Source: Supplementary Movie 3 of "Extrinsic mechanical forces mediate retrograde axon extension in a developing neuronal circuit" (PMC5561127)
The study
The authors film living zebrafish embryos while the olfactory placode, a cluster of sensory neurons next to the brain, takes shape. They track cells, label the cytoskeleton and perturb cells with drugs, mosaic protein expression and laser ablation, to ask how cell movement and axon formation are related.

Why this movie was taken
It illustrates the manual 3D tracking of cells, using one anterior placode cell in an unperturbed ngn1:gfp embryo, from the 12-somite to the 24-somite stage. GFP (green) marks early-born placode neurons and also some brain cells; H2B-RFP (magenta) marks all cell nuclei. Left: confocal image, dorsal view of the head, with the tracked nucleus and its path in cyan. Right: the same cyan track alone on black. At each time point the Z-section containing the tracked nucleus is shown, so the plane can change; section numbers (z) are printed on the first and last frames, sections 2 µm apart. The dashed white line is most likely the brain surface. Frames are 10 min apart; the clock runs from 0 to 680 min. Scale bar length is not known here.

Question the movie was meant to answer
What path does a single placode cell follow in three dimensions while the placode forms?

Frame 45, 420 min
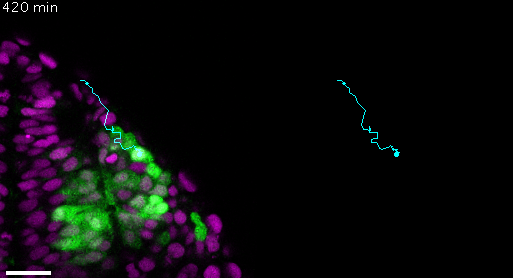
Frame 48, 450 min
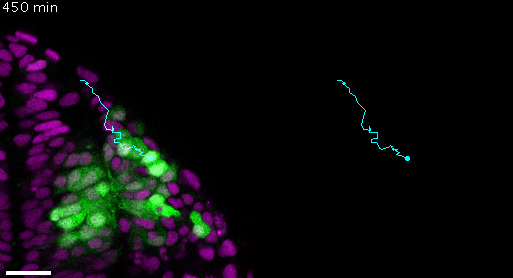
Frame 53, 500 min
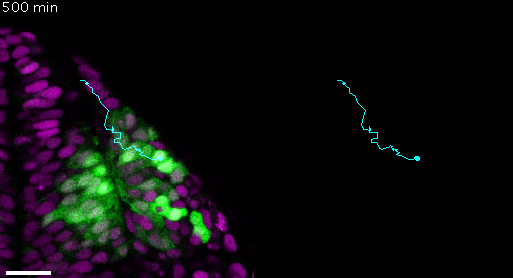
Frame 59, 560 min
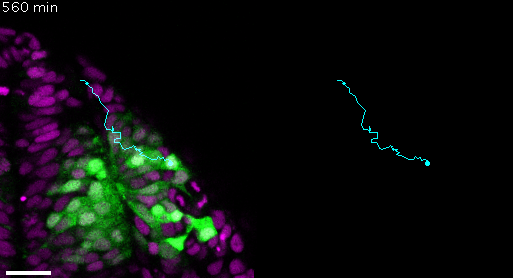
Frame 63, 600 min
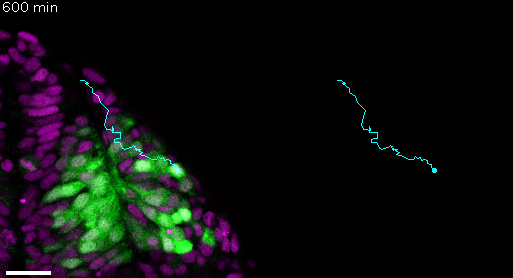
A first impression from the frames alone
A small, round GFP-excluding body stays enclosed by GFP-rich neurons for over two hours; a dense chromatin sphere later appears close by. Seen: from 390 min a sharply round, dark to faintly H2B-RFP-positive body, smaller than neighbouring nuclei, sits within or between the brightest posterior somata. It is still recognisable at 410, 430, 450, 470, 490, 500 and 510 min, probably at 530-550 min, and keeps its place in the group while the section changes. From 580-590 min a bright, smooth chromatin sphere lies about one nuclear width away. Inference: it could be a cell engulfed or trapped by neurons that then dies, a phagosome held by a neuron acting as a non-professional phagocyte, or a small GFP-negative cell caught in the neuronal group. A tiny lumen or rosette centre is less likely if the H2B-RFP in it is real. The notes treat only the later sphere as death or debris and do not mention the long-lived enclosed body.

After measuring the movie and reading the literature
Small chromatin-containing body among young olfactory neurons
In one zebrafish embryo, one round body about 3–4 micrometres across, holding some chromatin but little or no green label, stayed among bright young smell neurons for about 160 minutes; it may be a remnant of a dead cell, but death and engulfment were not tested.

What cannot be tested comes first. The movie has no membrane, cell-death or lysosome marker and no full stack, so death and engulfment remain inference.

What is seen is one body in one embryo. Among the brightest posterior ngn1:gfp neurons, a round spot excludes GFP and contains histone label from 390 to 550 min. It is visible in 16 of 17 frames, and a strict detector finds it in 11 of them. It measures 2.8–3.9 µm, against about 6 µm for neighbouring nuclei by rough segmentation and about 5.6 µm from the nuclear areas the paper plots. Of 51 enclosed GFP holes in the movie only 16 contain clear red: 11 are this body and 4 are the later sphere.

Movie 15 shows the same embryo with a 24-frame offset, and the hole deepens there at the matching times. This confirms the object but is not an independent repeat. In Movie 16 the same detector finds no such body.

The body stays 9–11 px from one bright neuron in 13 of 13 measured frames while both move. It therefore keeps its neighbour. Being beside that cell would give the same result as being inside another. GFP surrounds it completely in only 5 of 13 frames.

The best reading is a remnant of a dead cell, lodged in or between neurons, at about 55%. GFP exclusion, small round shape and histone content favour it. Against it, the chromatin is as bright as a normal nucleus rather than condensed, red contrast is weak in the first frames, and no dying source was traced. A small part of a GFP-negative cell, and a micronucleus from the bright neuron's division on the spot at 320–330 min, remain serious rivals.

The proposed sequel, death giving the dense sphere at 580–610 min, is undecided. The sphere is real and sits in its own GFP hole, 6.6 µm away. I first took a faint notch at 590 min as proof of two objects; against random positions it is not significant. The gap at 560–570 min leaves both options open.

The paper does not mention the body. I looked at Figs 1, 2, 3 and 8 and Supplementary Figs 2–5. It reports very few apoptotic cells, which fits an occasional corpse. The nearest paper opened shows uptake of apoptotic cells by early zebrafish epithelium. What is left as new is a single candidate among placodal neurons, with uptake unproven. The authors' stack, and a membrane marker in new embryos, could decide it.

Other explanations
(1) Small or narrow part of an ordinary GFP-negative cell between neurons: 20%. For: ordinary red brightness, open lower side in 8 of 13 frames. Against: small and round in nearly every frame despite section changes; separate red spot in f56–58.
(2) Micronucleus from the bright neuron's own division at 320–330 min on the spot: 20%. For: place, timing, moderate histone. Against: 3–4 µm is large and free GFP should enter (general knowledge).
(3) Lumen or empty vacuole: under 5%; red spot inside.
(4) Imaging artefact: under 2%; many frames and a second view.
Separate question, is the later sphere the same body condensed? Open, about 30%. Against: 6.6 µm jump over 30 min, and a dimmer GFP neighbourhood. For: the body is lost at f59–60, just before the sphere appears, and no residual hole is detectable above chance afterwards.

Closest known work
Nearest opened: PMC13522565 (passages): epithelial cells of early zebrafish embryos engulf apoptotic cells and form phagosomes. Same: non-professional clearance in live zebrafish embryos. Differs: surface epithelium at 4.5–6.5 hpf, induced death, uptake actually demonstrated.
PMC5561127 (source, passages): same embryo; apoptosis rare; nothing on engulfment.
PMC10651105 (opened, no matching passage): otic ganglion assembly.
Abstract only: PMC8085119, mouse blastomeres clear dead neighbours; PMC9674339 and PMC4553390, zebrafish microglia clear neurons.
Memory only, not found: neural crest and neuronal progenitors as phagocytes.
Left as new: at most one candidate example among placodal neurons; uptake not shown.

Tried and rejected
Noise or display fault: rejected. My own earlier claim that the sphere is probably a separate object, resting on a residual notch at f62: withdrawn after the control (contrast 1.24, matched by 7% of random places). The same control is strict: at f58, where the body is plain to see, 5% of random places match it, so a faint body could be missed. Origin: f30–41 show the bright neuron's division and irregular chromatin just anterior at f35–36, possibly another mitosis; no link traced. First run of the detector gave no output and was replaced. Movie 15 detector hits on the authors' tracking dots are ignored.

